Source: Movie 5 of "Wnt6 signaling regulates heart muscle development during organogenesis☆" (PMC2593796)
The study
The authors ask whether the secreted signal Wnt6 has a role in heart development in Xenopus. They lower Wnt6 with antisense morpholinos injected into early embryos, or raise it or its pathway at chosen stages, then examine embryo morphology, the heart and heart gene expression.

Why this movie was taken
It belongs to a set of films of the heart area in stage 42 embryos injected with a control morpholino or with one of two Wnt6 morpholinos that target different sequences in the Wnt6 mRNA. This embryo received Wnt6 MO2; the control morpholino embryo is in Movie 4. It is a single view of one embryo, anterior to the right. No fluorescent marker or stain is mentioned for this film, and the frames carry no labels, clock or scale bar. The dose for this embryo, frame interval, playback speed and magnification are not stated.

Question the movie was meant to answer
What does the heart area look like in an embryo injected with Wnt6 MO2, and what movement, if any, can be seen there?

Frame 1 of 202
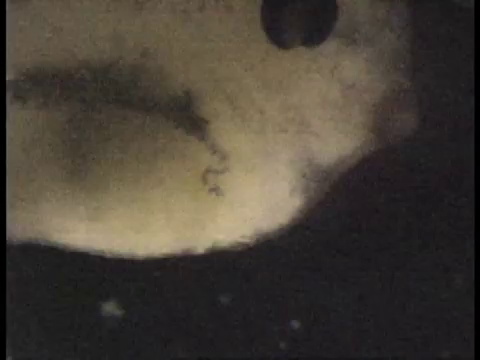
This is the head and anterior belly of a stage 42 Xenopus tadpole in side view. The pigmented eye lies dorsally, the probable cement gland forms the darker knob at the front, and the yolk-laden endoderm of the gut fills the pale belly. Melanophores, derived from neural crest, line the upper flank and trail down over the gut.

The heart normally sits ventrally between the cement gland and gut, beneath the pharynx. By this stage a control heart has looped into atrium, ventricle and outflow tract. Its cardiomyocytes contract rhythmically, drawing blood from the veins and driving it toward the gill arches inside a fluid-filled pericardial cavity.

The morpholino should block production of Wnt6, a secreted signal. Wnt signals can promote or restrain heart muscle formation depending on timing, so losing one could change how much myocardium forms, how it is shaped, or whether it pumps.

In this embryo, the heart area is a small, greyish, more translucent patch in the notch just ahead of the yolk, with a few fine dark marks. Opaque tissue hides any chamber boundaries, and no blood is clearly visible. A still cannot show beating, so neither heart size nor function can be judged yet; rhythmic displacement confined to this patch would reveal working myocardium.

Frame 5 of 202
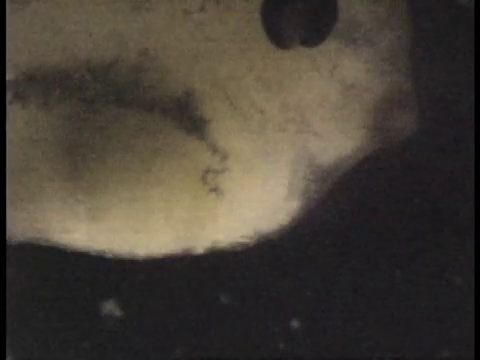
The heart area may be moving on its own here. The translucent zone extends slightly backward against the front of the yolky gut: a grey strip that was faint and ragged at first is broader and sharper-edged by the third frame, and stays so through the fifth. The eye, the flank melanophores and the belly outline hold still, so the tadpole is neither swimming nor twitching as a whole. The fine dark marks over the patch also barely shift, suggesting that they lie in the overlying skin or pericardial wall while something deeper moves.

One phase of a heartbeat could do this, with contracting or refilling myocardium displacing pericardial fluid and nudging the tissue behind it. That remains a guess: the shift is small, compression blurs this boundary, and no return stroke has appeared. Repetition would support working cardiomyocytes despite the Wnt6 morpholino. No chamber or blood flow is resolved, so pumping cannot be inferred.

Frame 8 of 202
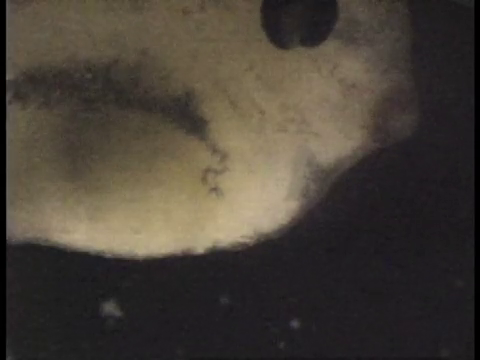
The heart area now begins a probable return stroke, which modestly strengthens the case for a beat. The translucent strip against the front of the yolky gut stays broad and sharp-edged through the seventh frame, then in the eighth its rear border starts to move forward again and the strip begins to narrow. The eye, flank melanophores and belly outline stay put, so a twitch of the whole tadpole is unlikely.

A hold of about five frames followed by a reversal would fit myocardium changing between contracted and relaxed states, shifting the pericardial fluid and thin tissue beside the gut. Which state is which cannot be told, because no chamber wall is visible. The strip has given back only about a third of its widening, so this is not yet a complete out-and-back movement, still less a rhythm, and compression could soften so faint a border. If it completes and repeats, some cardiomyocytes are probably contracting despite the Wnt6 morpholino; that would still not show normal chambers or effective pumping.

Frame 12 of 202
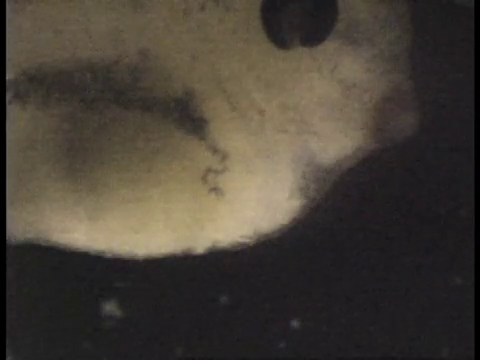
The heart area completes its return stroke here, so one full outward and return excursion has now been seen. The translucent strip against the front of the yolky gut narrows steadily from the ninth frame, as its rear border moves forward and its front border moves back, and by the twelfth it is about a third of the width it had at its broadest. The eye, the flank melanophores and the winding pigment trail over the gut keep their positions, so body muscle is not moving the whole tadpole.

A strip that closes from both sides fits a fluid-filled space or chamber changing size beneath the skin, as expected if cardiomyocytes contract and relax, better than a fold of tissue sliding past. This modestly supports excitable, contractile myocardium despite the Wnt6 morpholino. A single excursion cannot establish a rate, and which end of it is contraction is still unknown. No chamber outline or moving blood is visible, so heart size, looping and pumping remain open.

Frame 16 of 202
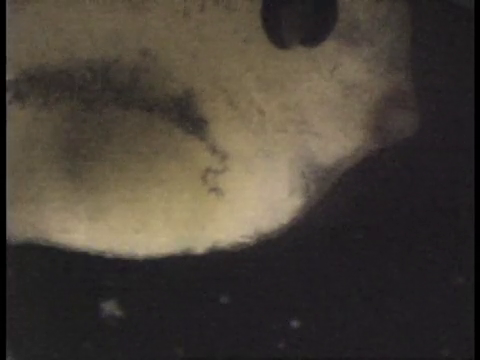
The heart area pauses at its narrowest and then starts a second excursion, so the movement begins to repeat. The translucent strip against the front of the yolky gut stays narrow through about the fifteenth frame, then its rear border moves back again and the strip widens in the sixteenth. It was last at this point, half open and widening, in the first two frames, which gives a provisional cycle of about fifteen frames. The pale tissue at the strip's ventral end is near its brightest now, slightly after the strip was narrowest. The eye, flank melanophores and belly outline stay in place, so the movement is still local.

A repeat in the same place favours cardiomyocytes firing under a pacemaker over random tissue movement or gut motility, though one cycle cannot show regularity. The fine dark marks look drawn into a thin curved line because the strip's front edge now lies against them; the marks farther forward stay put, so they are probably in overlying skin or pericardial wall.

If so, the Wnt6 morpholino has not abolished contractility here. It could still have altered heart size or shape, which remain hidden, as does any blood flow.

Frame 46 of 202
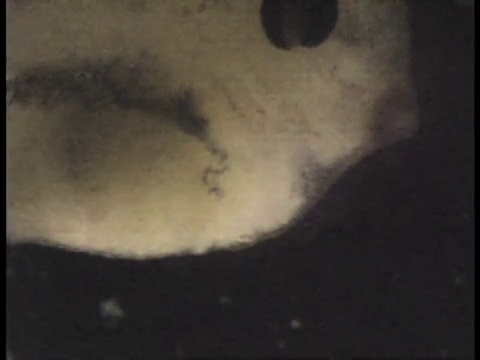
The heart area goes through two more of the same excursions, about fifteen frames apart, which makes a regular heartbeat the best explanation. The translucent strip against the front of the yolky gut is broadest and sharp-edged near frames 20 and 36 and narrowest near 28 and 43, and by 46 it is widening again. The pale tissue at its ventral end brightens a few frames after each narrowing, near 31 and 47. The eye, flank melanophores and pigment trail over the gut hold still. Only the belly outline just behind the heart area shifts with the beat, by about a hundredth of an eye's width, as if nudged from within.

Even spacing in the same place points to pacemaker-driven cardiomyocytes rather than gut motility or a brief twitch. It says that some heart muscle is excitable and contractile despite the Wnt6 morpholino.

The resting anatomy is unchanged: the notch between cement gland and belly has not visibly swollen or collapsed. Any heart muscle present still shows no chamber outline or blood flow.

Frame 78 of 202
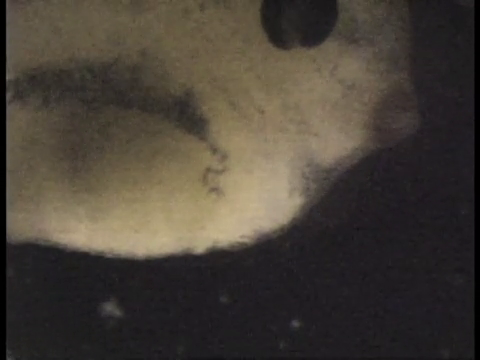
The heart area beats on at the same pace, so contractile tissue is still active and regularly driven beneath the skin. The translucent strip against the front of the yolky gut is broadest near frames 51 and 67, narrowest near 59 and 74, and widening again at 78. Those times continue the spacing of about fifteen to sixteen frames, and each excursion is as large as the ones before. Return to the same two states at the same place fits cardiomyocytes repeatedly contracting and relaxing; gut motility is less likely because the belly and its pigment trail stay still.

A faint, warmer tint lies beside the dark marks from about frame 59 and vanishes by 70. It switches on and off abruptly and does not pulse with the strip, so it is probably a compression artefact, not blood.

The tissue itself has not changed: the notch is neither swollen with fluid nor collapsed. This supports persistent activity despite the Wnt6 morpholino, but with no visible chambers or blood, it says nothing firm about myocardial size, looping or pumping strength.

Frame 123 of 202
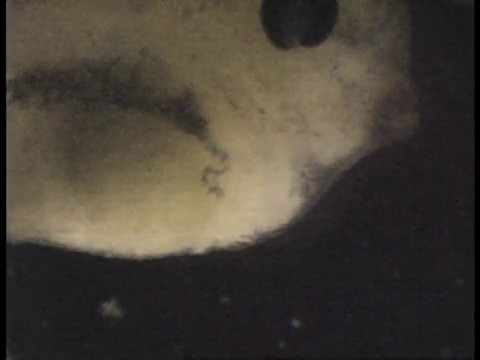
The heart area passes through three more cycles in this interval, with no lasting change. The translucent strip against the yolky gut is broadest near frames 83, 98 and 112, narrowest near 90, 105 and 120, and starting to widen at 123. The eye, cement gland and belly pigment keep their places. The spacing is still about fifteen to sixteen frames, so whatever paces the cardiomyocytes is neither slowing nor skipping a beat that can be detected here.

A faint, warmer tint lies beside the dark marks in the patch from about frame 104. It could be haemoglobin in blood pooled in or near the heart, but it appears and fades in steps and does not pulse with the beat or move as a stream, so a compression artefact is more likely.

The notch has not visibly ballooned, so there is no clear pericardial oedema, a common result of failing circulation in tadpoles. The Wnt6 morpholino's effect on chamber size and pumping remains unresolved.

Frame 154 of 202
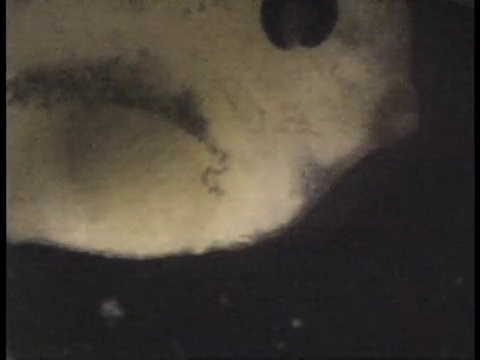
The heart area completes two further cycles and ends this interval in much the same state, so its contractile tissue is neither visibly failing nor strengthening. The translucent strip against the yolky gut is broadest near frames 128 and 143 and narrowest near 136 and 151, and it is beginning to widen by 154. The eye, cement gland and belly pigment stay in place. Each excursion is about as large as those at the start of the film, as expected if the same cardiomyocytes keep shifting fluid or a thin wall there.

The warmer tint raised as possible pooled blood has largely faded to grey, which again favours a compression artefact over haemoglobin. The notch still shows no obvious oedema. With Wnt6 MO2 present the local movement persists at a steady pace, but no chamber or blood stream shows that it pumps.

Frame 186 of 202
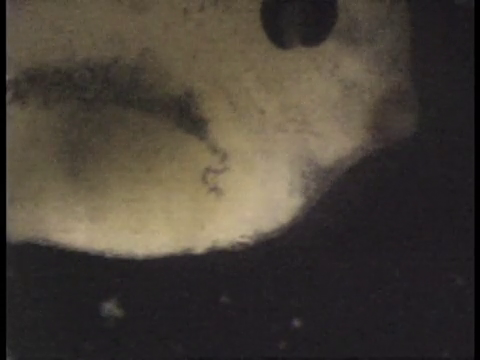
The heart area keeps its steady beat through two more cycles, so its contractile tissue has worked through nearly the whole film. The translucent strip against the yolky gut is broad and straight-edged near frames 158 and 175, narrow near 166 and 182, and widening again at 186. The softening that sets in around frame 179 is the start of the narrowing that ends near 182, so it is part of the beat rather than a smaller beat of its own. The eye, cement gland and winding belly pigment stay in place, which still argues against body muscle or gut motility and for cardiomyocytes shifting fluid or a thin wall locally.

The notch has neither filled with fluid nor collapsed. Recurring local movement suggests that Wnt6 MO2 did not abolish contractility, but heart size, chamber shape and pumping are still hidden by the opaque tissue.

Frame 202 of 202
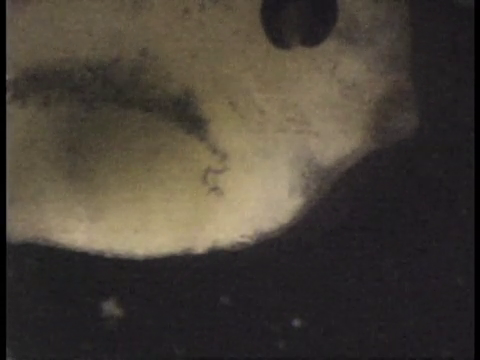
The heart area goes through one more cycle, so contractile tissue is active to the end of the film. The translucent strip against the yolky gut is broad and straight-edged near frame 191, narrowest near 198 and widening again at 202. The softening near 199 is therefore the narrow phase of this beat, in step with all the earlier ones.

Cardiomyocytes shifting fluid or a thin wall remain the best explanation. Pharyngeal muscle could also tug on this region, but the jaw and cement gland stay still, as do the eye and belly pigment.

Taken together, the film indicates that Wnt6 MO2 left rhythmic contractility in this embryo. The movement stays small, and no looped chambers or blood stream are resolved, which could reflect altered heart muscle or simply opaque overlying tissue. Deciding between them needs the control embryo and stained or sectioned hearts.

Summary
In a stage 42 tadpole, pacemaker cells trigger cardiomyocytes, whose contraction moves blood and shifts fluid and walls in the pericardial cavity. Here, the small heart area between cement gland and yolky gut moves rhythmically throughout. The translucent strip against the gut is broadest near frames 4, 20, 36, 51, 67, 83, 98, 112, 128, 143, 158, 175 and 191, and narrowest about halfway between. It changes two- to threefold in width by moving at both borders, and its rear border swings by about 7% of the eye's width. The pale tissue at its ventral end brightens about three frames after each narrowing, near 16, 31, 47 and so on. The interval is about 15.4 frames, with no pause or drift and no lasting change in amplitude.

The eye, cement gland, jaw and pigment trail stay still, and only the belly outline just behind the heart area is nudged slightly with each beat, making body twitching or gut motility unlikely. Beating heart muscle is the best explanation. The true rate is unknown; if the film plays in real time at 30 frames per second, it is near 117 beats per minute.

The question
With Wnt6 MO2, the heart area is a small, greyish, mottled notch with dark marks, without obvious pericardial swelling, and it shows a local, regular beat: about thirteen repeats from frame 1 to 202. Contractile tissue is very probably present.

Beside the control embryo of Movie 4, the difference is clear. The control shows a large rounded chamber that visibly changes size, with more tissue moving above it. The area that moves with the beat is about a third as large here, and the strongly moving part about a sixth. A second MO2 embryo (Movie 7) also beats, but over an even smaller area, along thin edges. So in this embryo Wnt6 MO2 goes with a smaller visible movement rather than a silent heart. That fits a smaller or misshapen heart, but tissue here is more opaque and the views differ, so true heart size, chambers, looping and blood flow are not resolved. One embryo also cannot establish what losing Wnt6 does.

In other work, Wnt6 from the epidermis favours pericardium and Wnt/β-catenin signalling restricts myocardium (PMC9363125). Simple loss of that restraint would predict more heart muscle, so the small movement here may reflect faulty shaping or function instead. That is a guess.

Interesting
First, the rhythm is regular to within about a frame, so pacing survives the morpholino. The control beats every 13.3 frames, a little faster, and the other MO2 embryo every 15.6, but an MO3 embryo (Movie 6) matches the control at about 13.2. With single embryos, temperature or small stage differences could explain this. In other Xenopus morphants, calcium waves continue in ventricles that do not contract (PMC4990356), so pacing and contraction can fail separately. Timed films with calcium imaging of several control, MO1 and MO2 embryos would test this.

Second, a dark phase travels dorsally along the front of the heart area during each beat, taking about six frames from its ventral end to its top. This sequence repeats and is well supported as movement. It may mean that contraction or blood passes along the heart, for example between chambers or into the outflow tract, but a slanting wall moving as one piece could look the same. A myocardial reporter or labelled blood cells in a transparent embryo would decide.

Third, the notch shows no obvious oedema. Circulation may be adequate, or fluid may not yet have collected: Xenopus tadpoles live for days on diffused oxygen, and embryos with no heartbeat at all develop cardiac oedema only by stage 43 (PMC2786259). Confidence is low from one side view. Following embryos to later stages, measuring blood flow and sectioning the heart would separate these possibilities.

